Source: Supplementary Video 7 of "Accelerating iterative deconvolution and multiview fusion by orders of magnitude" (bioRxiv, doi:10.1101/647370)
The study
The authors develop software for deconvolution (computational deblurring) and for registering and fusing views of the same sample, and test it on samples including single cells, nematode and zebrafish embryos, and cleared mouse tissue.

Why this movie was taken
It is a long live recording used to try the methods on a large dataset. A 32-hour zebrafish embryo, in MS-222 and mounted in agarose, expresses Lyn-eGFP under the ClaudinB promoter, marking cell boundaries within and outside the posterior lateral line primordium. Dual-view light-sheet (diSPIM) volumes were taken every 30 s, 900 time points, 7.5 h; the printed clock runs from 0 to 450 min. Both panels are maximum intensity projections after deconvolution: lateral (top, YX) and axial (bottom, YZ). Labels mark anterior (left), posterior (right), skin and the coverslip direction. The stage was moved by hand periodically; black areas presumably lie outside the imaged field. The blue-to-white scale appears to show intensity. Scale bar 20 µm.

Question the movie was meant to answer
How do the lateral line primordium and the labelled cells around it behave over several hours, seen from the side and in depth?

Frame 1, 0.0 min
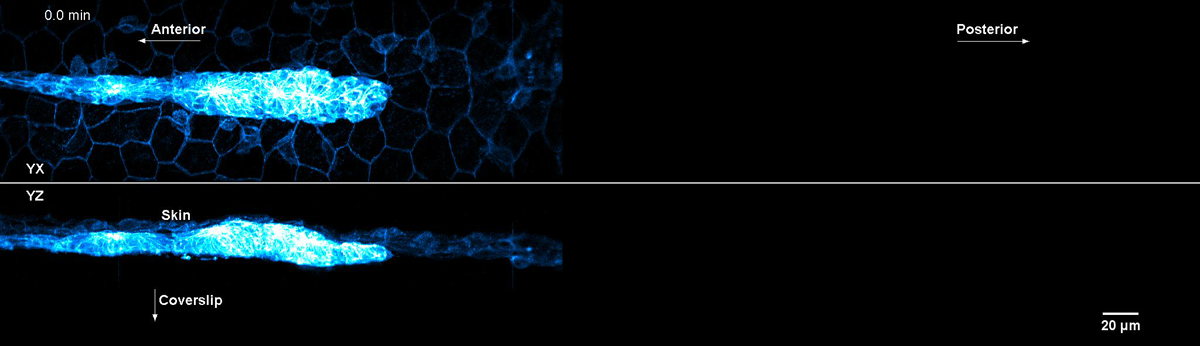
The posterior lateral line primordium, a cohesive cluster that in other work numbers roughly a hundred cells, is poised to travel down the trunk just beneath the skin, building sense organs as it goes. Lyn-eGFP anchors to membranes, so it outlines each cell where the ClaudinB promoter is active: strongly in the primordium, faintly in the broad polygonal skin cells. In other studies, the primordium follows a Cxcl12a stripe using Cxcr4b, while Cxcr7b in trailing cells removes the ligand, so the tissue makes its own gradient. Wnt signalling maintains the leading cells; FGF organises followers into epithelial rosettes, the proto-neuromasts later deposited behind.

The primordium already shows this front-to-back organisation. Membranes converge on bright foci in its body, as expected where rosette cells constrict their apices, whereas the posterior, leading cells lack such clear foci. In depth, the body is tall and domed and the tip is thin, its upper surface separated from the dim skin. Anteriorly, a narrower strand with a bright swelling is probably trailing cells, perhaps a proto-neuromast being left behind. Small angular cells among the skin outlines are of uncertain identity. The recording will test how migration, rosette organisation and deposition unfold together; one frame cannot show movement.

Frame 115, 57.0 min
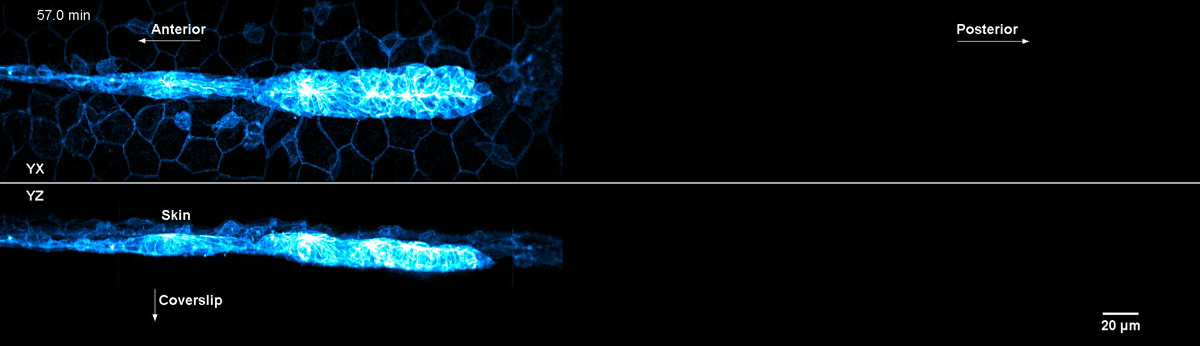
The primordium is migrating posteriorly as one cohesive tissue: its tip advances about 55 µm in 57 min, at a fairly steady pace of roughly 1 µm/min. The overlying skin cells barely shift, so this is true crawling beneath a stationary epithelium. Tip cells extend fine processes and, later, a thin, dim leading edge, consistent with the actin-based protrusions known to pull on the substrate, probably guided here by Cxcl12a.

The tissue also proliferates as it moves. A flank cell near the front, rounded in the first minutes, splits at about 11 min into two rounded daughters that then settle back into the flank, so division goes on among migrating cells without stopping the tissue.

Epithelial order spreads forward. Membrane foci now line the midline almost to the tip, where they were absent earlier, and the thin front has thickened so the domed profile evens out. FGF-dependent apical constriction is probably recruiting cells that were previously leaders into new rosettes.

The trailing swelling travels only about half as fast as the main body, so the neck between them lengthens and narrows. It therefore still moves, which suggests a proto-neuromast slowing toward deposition, not one already deposited.

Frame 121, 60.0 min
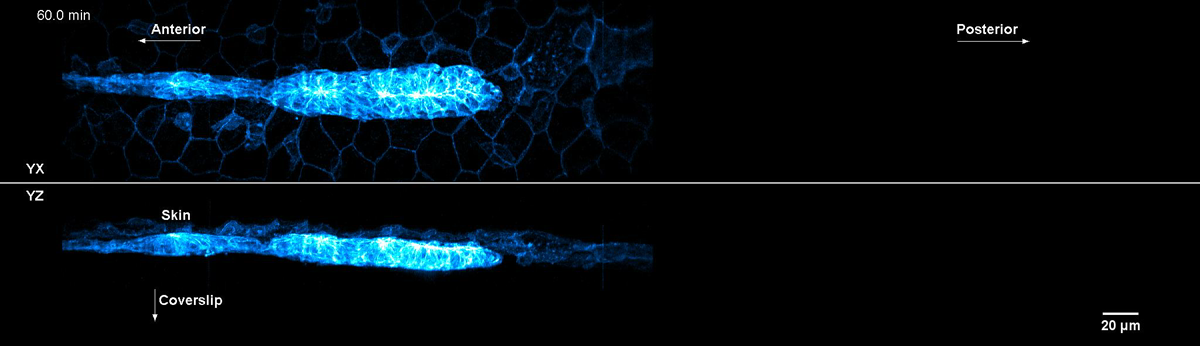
The primordium keeps crawling posteriorly as one tissue. Its tip gains a few micrometres in 3 min while skin-cell vertices hold their positions, so the pace roughly matches the first hour. Its rosettes are unchanged: the midline foci and the trailing swelling, still tethered by the narrow neck, persist. That is expected, since apical constriction and deposition are slow at this scale.

Moving the stage now reveals the path ahead. Polygonal skin cells continue posteriorly, but no strongly labelled strand lies beneath them, so the primordium is advancing into territory its own cells have not yet occupied. In depth, the skin lies lower ahead of the tip than over the body, suggesting that the primordium wedges beneath it and lifts it, although trunk curvature could also explain this. Puncta in the skin ahead may be Lyn-eGFP-bearing vesicles.

Small rounded membrane outlines now sharpen at the tip, but they appear with the stage move, as does dimming of the rear, so neither shows a real change in protrusion or expression.

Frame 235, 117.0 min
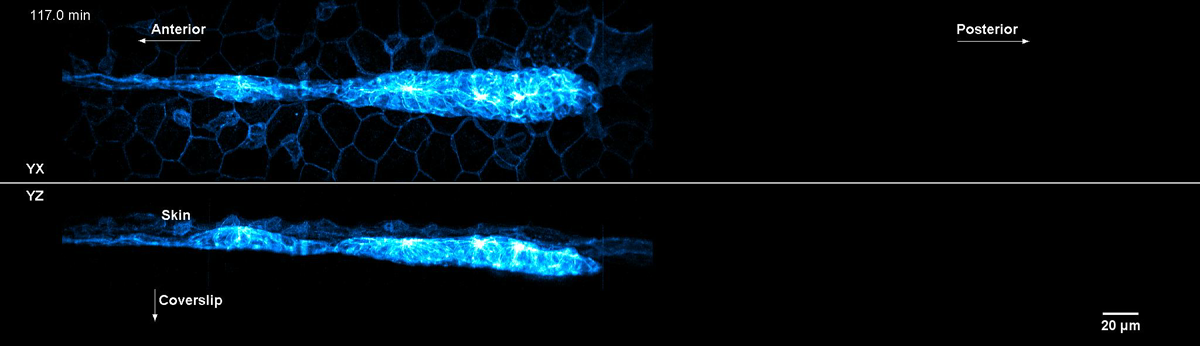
The primordium keeps crawling at a steady 1 µm/min or so, its tip gaining about another 55 µm while the neighbouring skin vertices stay put, so traction at the front is evidently sustained. Within it, the midline membrane signal sharpens into a few discrete foci with membranes fanning from each. In depth these foci sit at the skin-facing surface, which marks the constricted apices of separate rosettes, probably maturing under FGF signalling. The leading cells still lack comparable foci.

A flank cell rounds up from about 84 min, bulges from the tissue and splits at about 93 min into two rounded daughters, so division again continues during migration. A small, dim cell that lay just ahead of and beside the tip moves the opposite way, shifting about 25 µm anteriorly and away from the midline while changing shape as the primordium passes. The authors identify such a cell here as a migrating immune cell; no lineage marker tests that in this view.

The proto-neuromast follows at about 0.6 µm/min without stopping. The neck behind the main body thins and modestly lengthens, and behind the proto-neuromast trailing cells are drawn into fine parallel strands, as expected of future interneuromast cells.

The tip tilts away from the skin, but the skin rises by a similar 3 µm or so over the body and ahead of the tip. Local lifting is therefore not resolved here, although other work reports skin displaced upward by the primordium [PMC7688310]; trunk curvature explains the slope.

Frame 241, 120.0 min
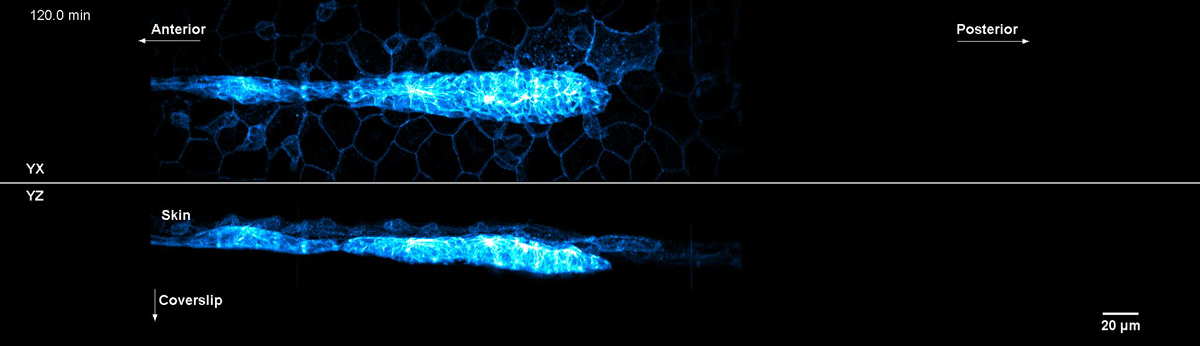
The primordium keeps migrating as a cohesive tissue. Its tip gains roughly 5 µm in 3 min beneath stationary skin cells, consistent with the earlier pace given that part of the gain coincides with the stage move. Its rosettes persist, with the same apical foci, and the thin neck still tethers the proto-neuromast, whose expected shift of about 2 µm is too small to judge here. Nothing suggests that deposition has finished.

The skin ahead, newly in view, again overlies no strongly labelled tissue. It also continues toward the coverslip well beyond the tip, where no primordium lies beneath, which further favours trunk curvature over lifting by the migrating cells.

One skin cell beside and ahead of the tip is much larger than its neighbours, with Lyn-eGFP across its whole face. It may be an outer periderm cell with higher reporter expression, but its identity is uncertain. The crisper tip-cell outlines and dimmer rear accompany the stage move, so they are not evidence of remodelling.

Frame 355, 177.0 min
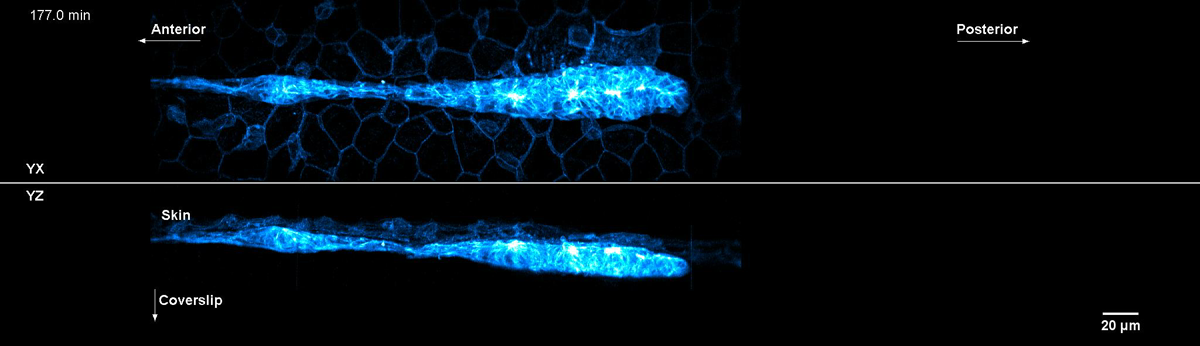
The proto-neuromast is probably entering deposition. It decelerates from about 0.6 to 0.3 µm/min over this interval and gathers into a compact knot around a bright focus. The tip also slows, to about 0.8 µm/min, but stays ahead, so the neck stretches into a long thin strand. In other studies, deposited cells lose migratory drive as trailing cells change their chemokine-receptor balance; here that is only an inference, and the cluster is still creeping.

The main body's rosettes become clearer: at least three discrete foci sit at the skin-facing surface with membranes radiating from each. The front two gain about 50 µm with their spacing of roughly 22 µm kept, so they travel as units. The rearmost gains nearly 60 µm and closes on the middle one, from about 43 to 34 µm. The body is thus compressed lengthwise while its leaders slow. In other work, slowing the leaders lets trailing cells catch up in the same concertina-like way [PMC13405218].

The leading edge repeatedly changes between blunt and tapered, suggesting protrusive activity. Beside the rear half of the body, the small motile cell, probably the immune cell, drifts a further 10-15 µm anteriorly and returns to the primordium's flank. The skin around the large skin cell rises only about a micrometre as the body passes, barely more than elsewhere, so any lifting is slight.

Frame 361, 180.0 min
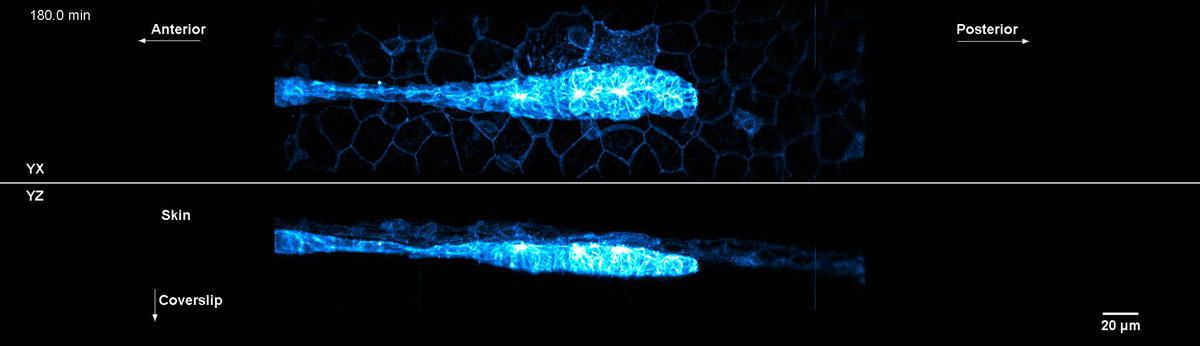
The primordium keeps crawling posteriorly with its rosettes intact. Its tip gains about 5 µm in 3 min while the large skin cell and its neighbours hold position. Part of that gain appears before the stage move, so migration is continuing, but the interval is too short to show whether the tip has recovered from its recent slowing. The three apical foci shift forward by roughly 2-3 µm with their spacing kept, supporting the idea that rosettes travel as units.

With imaging now crisper at the front, wedge-shaped cells are clearer around the front two foci, as expected of constricted apices. The leading cells look like rounded, closely packed compartments, but this clarity is not evidence of new epithelialisation.

The proto-neuromast is now cut by the field edge, so its deposition cannot be judged, though the neck still joins it to the main body. Ahead, the skin continues toward the coverslip over no strongly labelled tissue, and includes a small, brighter angular cell, possibly an ionocyte.

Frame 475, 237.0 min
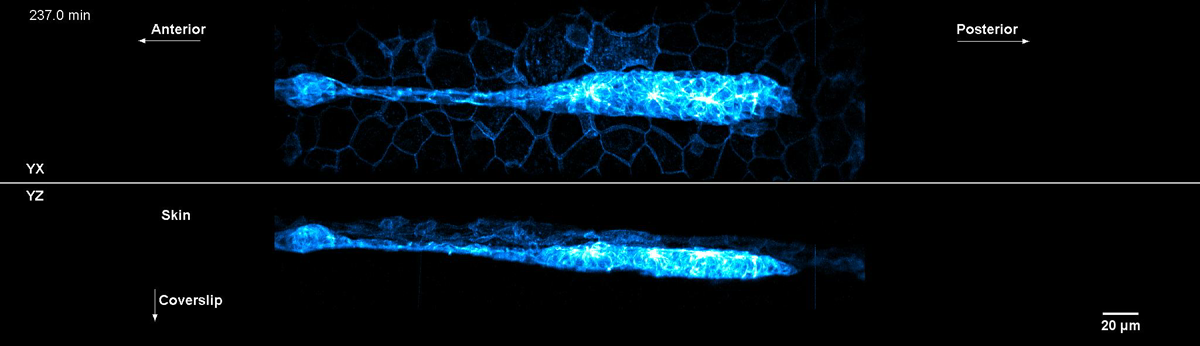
The primordium has regained its earlier pace: its tip advances about 55 µm in 57 min, so the slowing I noted was temporary. The front alternates between a pointed protrusion and a blunt edge, and ends with a thin process, consistent with bursts of leader-cell protrusion on otherwise sustained traction.

Behind the tip, the rear and middle foci gain only about 40-45 µm while the front focus gains about 50 µm, so the body lengthens again. The front rosette, the most recent of the three, remodels as it travels: its apical focus spreads into a midline seam that runs forward among the leaders, then gathers again into a brighter focus at the skin-facing surface. Because the focus can be followed throughout, this is probably an existing rosette drawing in former leaders and re-tightening, perhaps under FGF signalling, not a new one. The proto-neuromast, back in view as a compact dome, still creeps at roughly 0.3 µm/min; the neck lengthens and deposition remains unfinished.

Most skin vertices hold position, but the possible ionocyte, which lies deep in the skin near the primordium's level, narrows and shifts aside slightly as the primordium passes. The migrating tissue may be pressing on it, although active shape change cannot be excluded.

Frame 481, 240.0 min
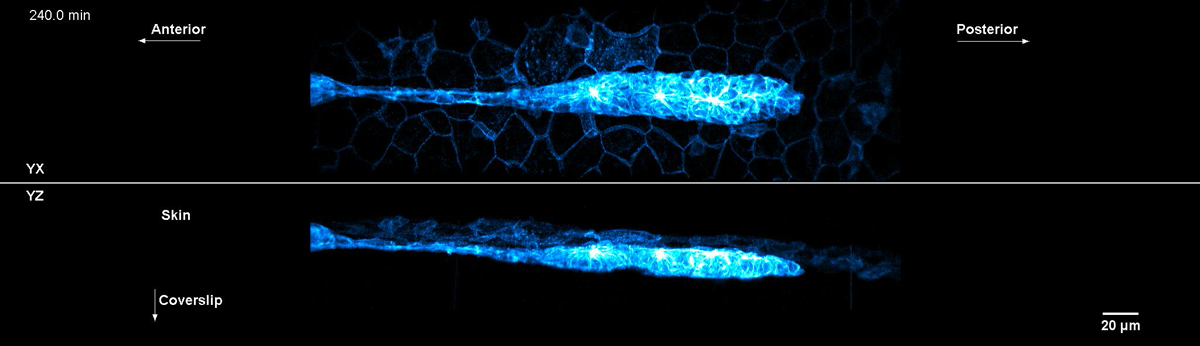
The primordium keeps crawling posteriorly, its tip gaining about 4 µm in 3 min beneath stationary skin cells. Some of that gain precedes the stage move, so the recovered pace of roughly 1 µm/min appears to be holding.

The front rosette, the newest of the three, looks better ordered: membranes now fan from its focus, forming a star at the skin-facing surface. The star is already emerging before the move sharpens it, which supports renewed apical constriction within this rosette rather than a purely optical gain. All three foci move forward by only 1-3 µm, so their relative speeds cannot be judged. The thin process at the tip gives way to rounded outlines only as imaging sharpens, so it is not evidence of protrusion retracting.

The proto-neuromast shows no clear displacement before the field edge cuts it, as expected of its slow creep, and it remains tethered by the neck. Skin ahead contains another bright angular cell, partly visible earlier and possibly an ionocyte.

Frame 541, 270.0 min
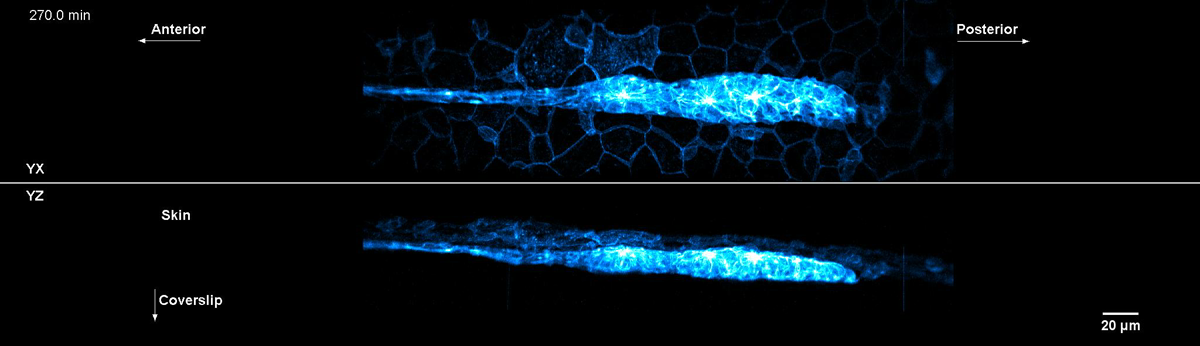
The primordium is probably preparing its next deposition. The rearmost rosette has slowed to about 0.5 µm/min, while the middle focus moves at about 0.9 and the tip at about 1 µm/min. The gap between the rear and middle foci therefore widens from roughly 35 to 47 µm, and a shallow waist forms between them in both views, setting off the rear rosette as its own dome. This lag could reflect weakened chemokine-driven traction in trailing cells, as in other work, but passive stretching is also possible.

Ahead of the waist, the middle focus closes slightly on the newest one, so rosette spacing is not fixed; my "carried as units" description holds only loosely. Leader cells briefly extend a thin process, then become blunt and taper again, with no lasting effect on speed.

The possible ionocyte and other skin cells largely hold position as the flank passes. The earlier proto-neuromast has left the field, but its strand still joins the body.

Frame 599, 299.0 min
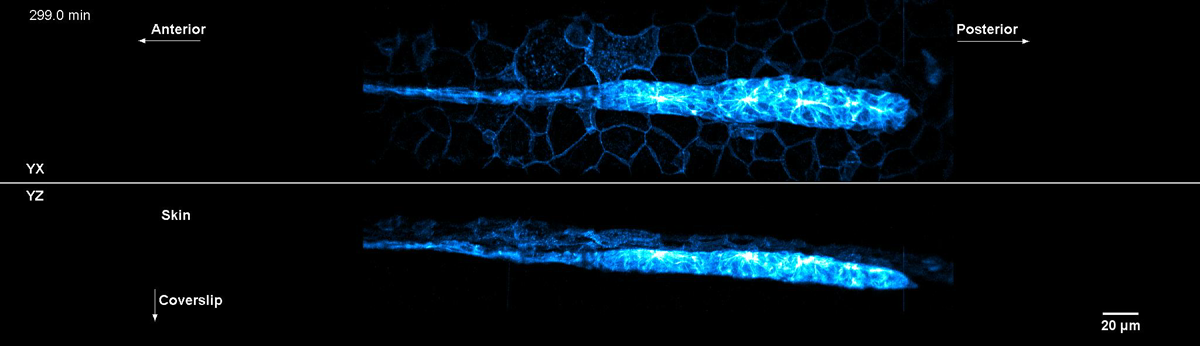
The primordium keeps migrating at about 1 µm/min, its tip gaining roughly 30 µm in 29 min past stationary skin cells, but the rear rosette has not detached further. That rosette advances at about 0.7 µm/min and the middle one at about 0.8, so their gap widens only from about 48 to 51 µm. The waist stays shallow, and in depth the body looks more even. This weakens my reading that the next deposition is starting; trailing cells are probably still pulled along by adhesion to the front, while the whole body stretches slightly.

The newest rosette matures: membranes converge more strongly on its focus and, ahead of it, run along the midline, with a faint streak at the skin-facing surface. Former leaders may be starting another apical centre, but no discrete focus exists yet.

The small angular cell that lay ahead of the tip, possibly an ionocyte, is touched at about 270 min and covered from view by about 282 min without travelling with the leaders, so it belongs to the tissue in the path. Later, a dim, narrow fringe does travel with the front, and weakly labelled leader protrusions could explain it.

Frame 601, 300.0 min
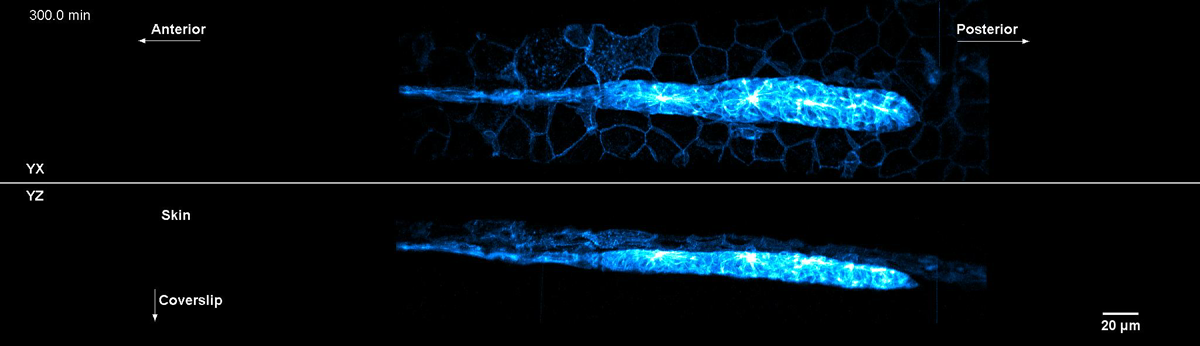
The primordium has barely had time to move in one minute, and its organisation is unchanged. The rear and middle rosettes keep their apical foci about 50 µm apart beneath stationary skin, the shallow waist persists, and the strand of trailing cells still joins the body until the shifted field cuts it off.

The stage move instead clarifies the front. Strongly labelled, tapered leader tissue now fills the position of the dim fringe, so I correct that reading: the fringe was probably leader cells dimmed near the edge of the well-imaged region, not a weakly labelled protrusion. Ahead of the newest focus, membranes meet along a bright midline streak reaching close to the tip. This fits former leaders beginning another apical centre, but the seam was already faintly present and the imaging is now sharper, so it does not show sudden constriction.

Newly revealed skin ahead again covers no strongly labelled strand.

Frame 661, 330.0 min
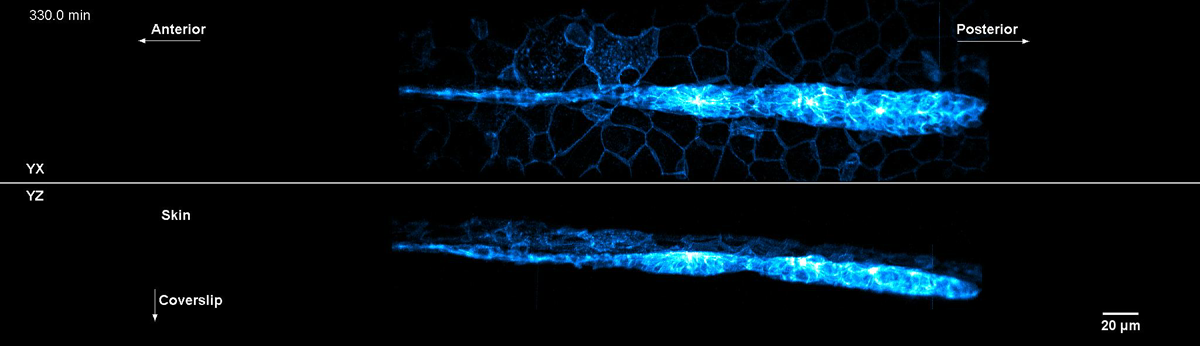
The primordium is again setting up its next deposition, this time more convincingly. The rear rosette advances only about 20 µm (0.7 µm/min), while the middle focus gains about 32 µm and the tip about 35 µm, so the rear-to-middle gap grows from roughly 50 to 62 µm. Between them the tissue thins into a distinct waist, clearest in depth, leaving the rear rosette as a separate dome. This restores the reading I weakened at 299 min, although the rosette still moves and remains connected. Reduced traction in trailing cells, held by adhesion to a faster front, would explain it.

Farther forward, the newest rosette's elongated midline signal gathers into a compact star that travels with the front, consistent with continued apical constriction. Leaders ahead of it retain a midline seam without a clear focus, and their edge turns from blunt to tapered.

Skin vertices largely hold position. A rounded outline becomes apparent at the large skin cell's margin beside the trailing strand; it may be a neighbouring cell uncovered as the body passes.

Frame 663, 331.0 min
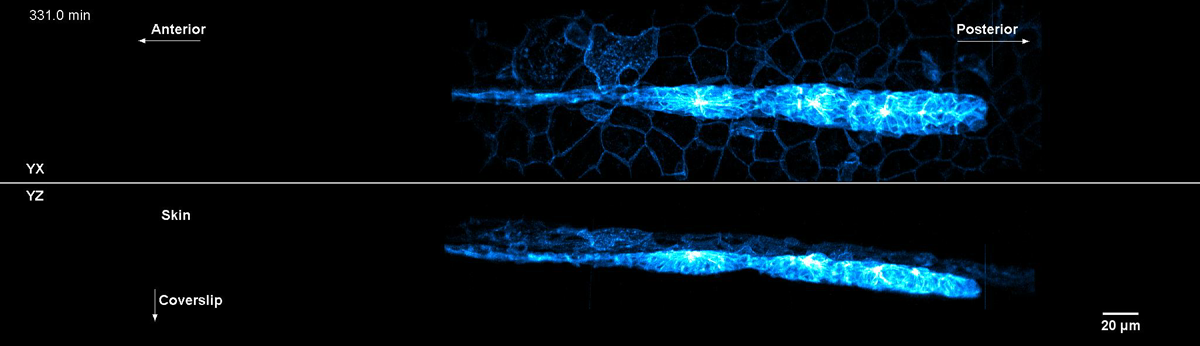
The primordium's organisation is unchanged in this minute, as expected when migration at about 1 µm/min shifts the tip by roughly its own measurement error. The rear rosette and its domed profile hold position, the waist in front of it persists in both views, and the trailing strand still joins the body, so the next deposition is neither completed nor reversed.

The stage move brings the tip clear of the field edge, and leader cells now appear as a blunt front of rounded, closely packed outlines. I therefore correct my last note: the apparent taper was probably edge dimming, not a change in leader shape. Membranes still converge on the three apical foci. A small bright spot at the skin-facing surface ahead of the newest one could mark another apical centre, but sharper imaging may account for it.

Behind, small hollow outlines persist along the trailing strand in depth, probably individual cell bodies within the prospective interneuromast chain.

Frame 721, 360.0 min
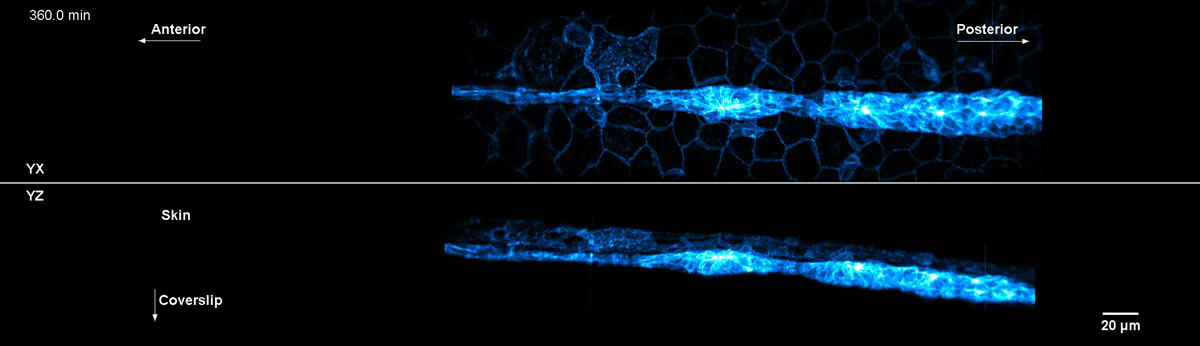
The primordium is now letting its rear rosette go, though it has not released it. That rosette advances only about 15 µm (0.5 µm/min), while the middle and newest foci each gain about 30 µm (1 µm/min). The rear-to-middle gap therefore grows from roughly 63 to 77 µm, and the waist stretches into a slender neck, leaving the rear rosette as a spindle-shaped dome in depth. This looks like the earlier proto-neuromast's separation, so trailing cells are probably losing traction while adhesion still links them to the faster front.

Ahead of the break, the middle and newest foci keep their roughly 40 µm spacing. The spot I doubted at 331 min persists as a fourth focus on the skin-facing surface, moving with the front 20-25 µm ahead of the newest rosette. Former leaders are therefore probably assembling another apical centre, replacing the rosette being shed. The leaders advance at least 30 µm before leaving the imaged field. The rounded cell by the large skin cell stays put as the trailing tissue thins, supporting its identity as an uncovered neighbour.

